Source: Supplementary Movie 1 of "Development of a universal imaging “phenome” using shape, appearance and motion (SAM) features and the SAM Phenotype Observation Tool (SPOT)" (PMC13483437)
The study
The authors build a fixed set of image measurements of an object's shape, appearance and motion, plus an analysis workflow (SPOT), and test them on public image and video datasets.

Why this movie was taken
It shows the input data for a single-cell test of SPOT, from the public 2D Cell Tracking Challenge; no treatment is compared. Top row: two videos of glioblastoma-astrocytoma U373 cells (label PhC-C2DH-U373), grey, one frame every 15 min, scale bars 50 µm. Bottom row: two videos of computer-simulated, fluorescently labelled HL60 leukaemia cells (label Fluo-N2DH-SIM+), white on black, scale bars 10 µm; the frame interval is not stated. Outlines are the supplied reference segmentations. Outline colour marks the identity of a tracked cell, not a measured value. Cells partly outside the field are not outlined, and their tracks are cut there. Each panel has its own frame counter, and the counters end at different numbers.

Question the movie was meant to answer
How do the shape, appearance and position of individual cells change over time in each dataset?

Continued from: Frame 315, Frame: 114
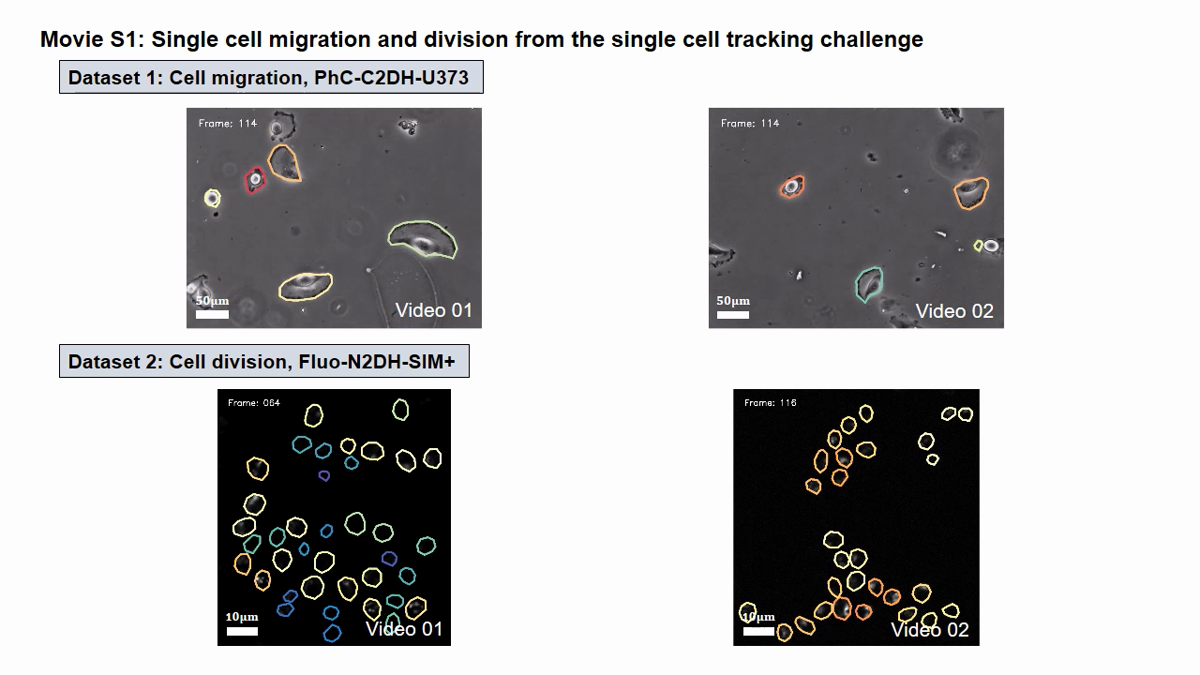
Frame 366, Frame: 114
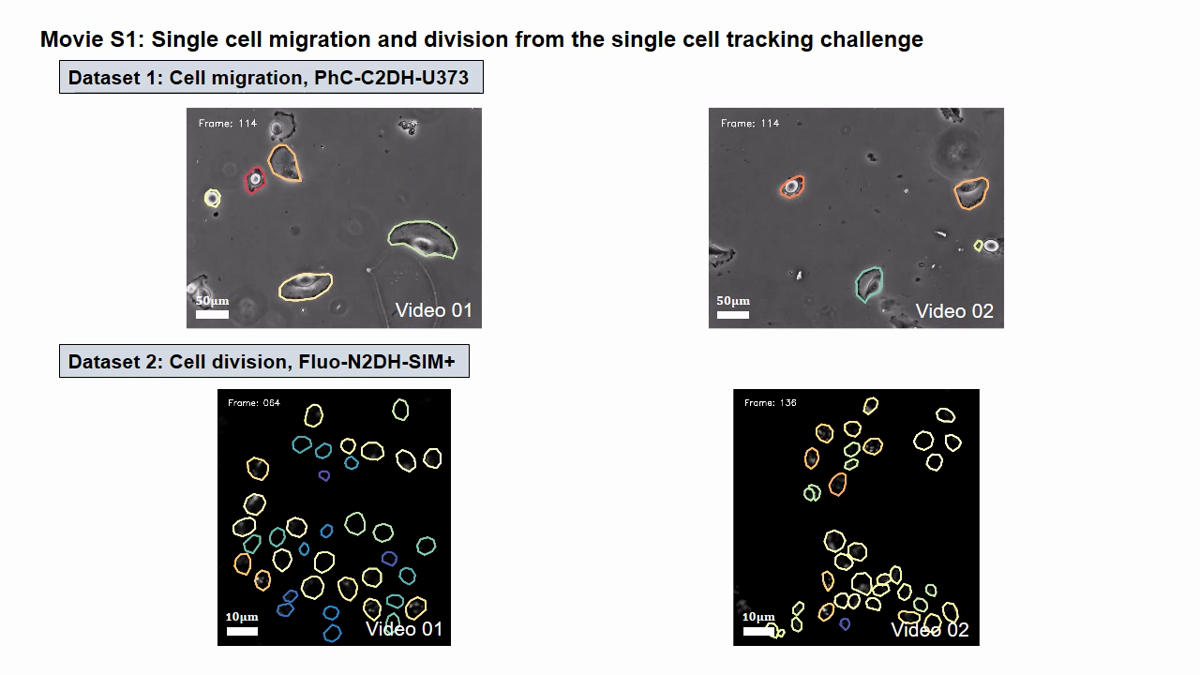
The sparse simulation runs a second, clustered wave of division, rising from 29 nuclei to about 37 between its frames 116 and 136. The lower nucleus that looked bright at 116 is spotted by 122 and splits very unequally by 126, so that brightening was early condensation. Three of its neighbours then elongate and are paired small nuclei by 132. These four were born at 73–74, so they lived 53–58 frames, matching the first wave. In the upper group, one nucleus is spotted at 129, elongated at 132 and split by 134. A second goes from spotted at 132 to a touching pair, while a third has only elongated. Nuclei at lower left and lower right also pair off by 134. The clustering therefore reflects shared birth times under a nearly fixed programmed cycle.

The four upper-right nuclei, born at 103–104, do not divide. Their tiny member nears its siblings' size by 122, so the earlier unequal division was probably apparent, from modelled focus or thresholding, though growth also fits. A nucleus at the left edge loses its outline while faint signal remains there, a boundary effect.

The U373 and crowded recordings have ended; their stillness is not arrest.

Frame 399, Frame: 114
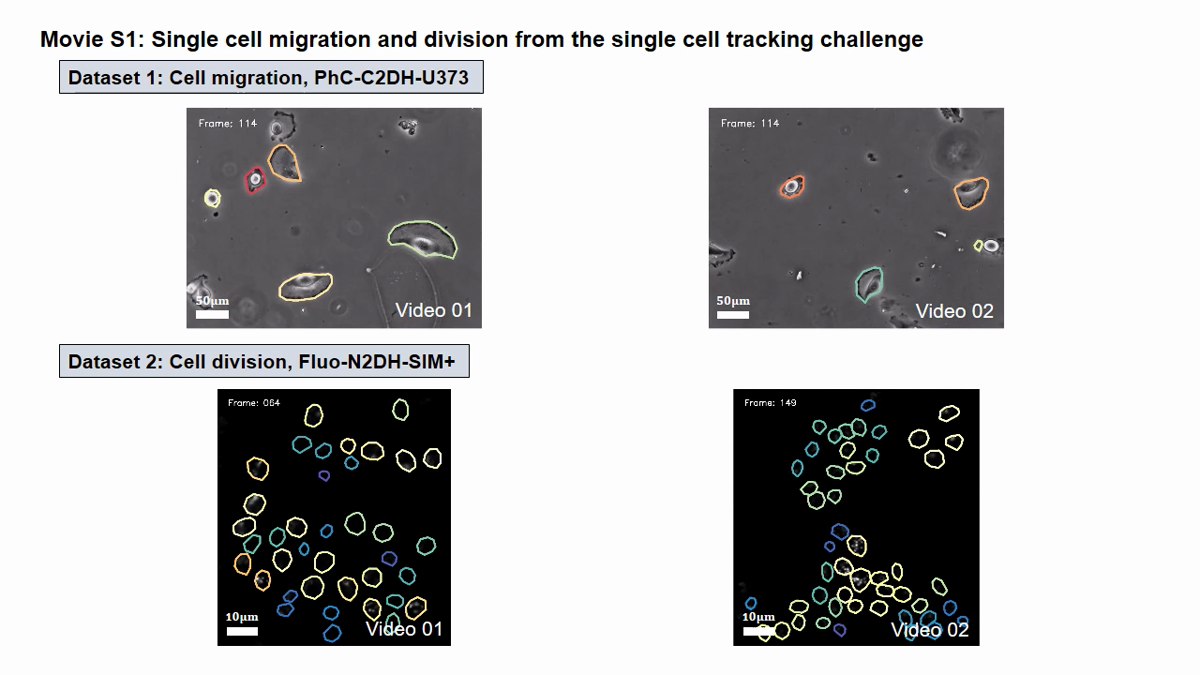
The sparse simulation's second division wave sweeps through the upper group and then reaches the lower one, taking the count from about 37 to nearly 50 outlined nuclei between its frames 136 and 149. The elongated upper nucleus splits by 138, and two neighbours become four small daughters by 140. Two more elongate at 140 and split by 142. The topmost spotted nucleus is replaced by one small new nucleus by 149, so its sister probably lies beyond the field edge.

In the lower group, elongated nuclei pair off by about 142. One large nucleus, born at 96, becomes spotted by 144 and splits unequally by 149, while two large neighbours turn spotted, so further divisions probably follow. A few nuclei gain outlines at the left edge, so entry also adds to the count.

The four upper-right nuclei, about 45 frames old, remain undivided. Their mothers lived 56–57 frames and other traced nuclei 53–59, so these four are simply not yet due, as a programmed cycle predicts.

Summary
U373 cells move by coupling protrusion to adhesion loss: a lamella spreads, the rear lets go, and the cell contracts and respreads. Actin polymerisation and myosin contraction probably drive this, but neither is labelled. Over 28.5 h (frames 0–114), single cells switched repeatedly between fan, crescent, spindle and compact forms. In the first video, the far-right cell spread by 34, contracted by 49–50, respread by 61, moved about 70 µm by 81, and ended as a crescent about 105 µm wide. Its neighbour moved roughly 60 µm from 61 to 81. No U373 division was clearly seen.

The simulated HL60 nuclei follow programmed rules: they become spotted, elongate and split, typically within about five frames. The crowded video divided asynchronously until it ended at 64. The sparse video grew from 8 nuclei to 17 by about 81, 25 by 94, 29 by 106 and nearly 50 by 149, with clustered waves at about 80–96 and 126–149. Nuclei followed from birth to division lived 53–59 frames, so the waves are successive generations.

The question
The movie answers this clearly as description and only partly as mechanism. U373 shape and appearance change together: flat, dark lamellae become compact, bright bodies as cells gain height, often within 15–30 min (frames 48–50, 109–111). Position changes more slowly, through repeated rear release (46–48, 58–59, 109–114).

The simulated nuclei change little in position. Their main events are texture change, elongation and splitting (34–39, 95–96, 116–149), followed by enlargement of daughters. Nuclear brightness is unreliable because the display appears to be rescaled: background noise disappears whenever a nucleus forms intense spots. Edge-cut tracks and apparent focus changes limit lineages and sizes. Forces and adhesions are not shown, and the simulation's frame interval is unknown.

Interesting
1. Rounded U373 cells usually respread, at least partly, without dividing (first video: 23–38, 49–61, 74–89). This could be reversible adhesion loss under tension. I am confident of the reversal, less so of the cause. Image paxillin and myosin light chain, and test whether blebbistatin reduces rounding.

2. Eighteen sparse simulated nuclei traced from birth to division lived 53–59 frames, whether they divided in the first or the second wave. A nearly fixed programmed cycle explains why sisters divide together and why the four nuclei born at 103–104 had not divided by 149. Confidence is high for this video; one simulation run cannot show how variable the model is. Compare the lifetimes with other runs and with real HL60 lineages, where variable cycle lengths should blur the waves.

3. No tracked U373 cell clearly divided in 28.5 h; a bright two-lobed body entered the second video already paired, but its lobes merged in view rather than separating. A long cycle, quiescence or imaging stress could explain this, as could the few cells and cut tracks. Confidence is moderate that division was rare here, low on cause. Use a FUCCI reporter and EdU in larger fields, with varied light dose.

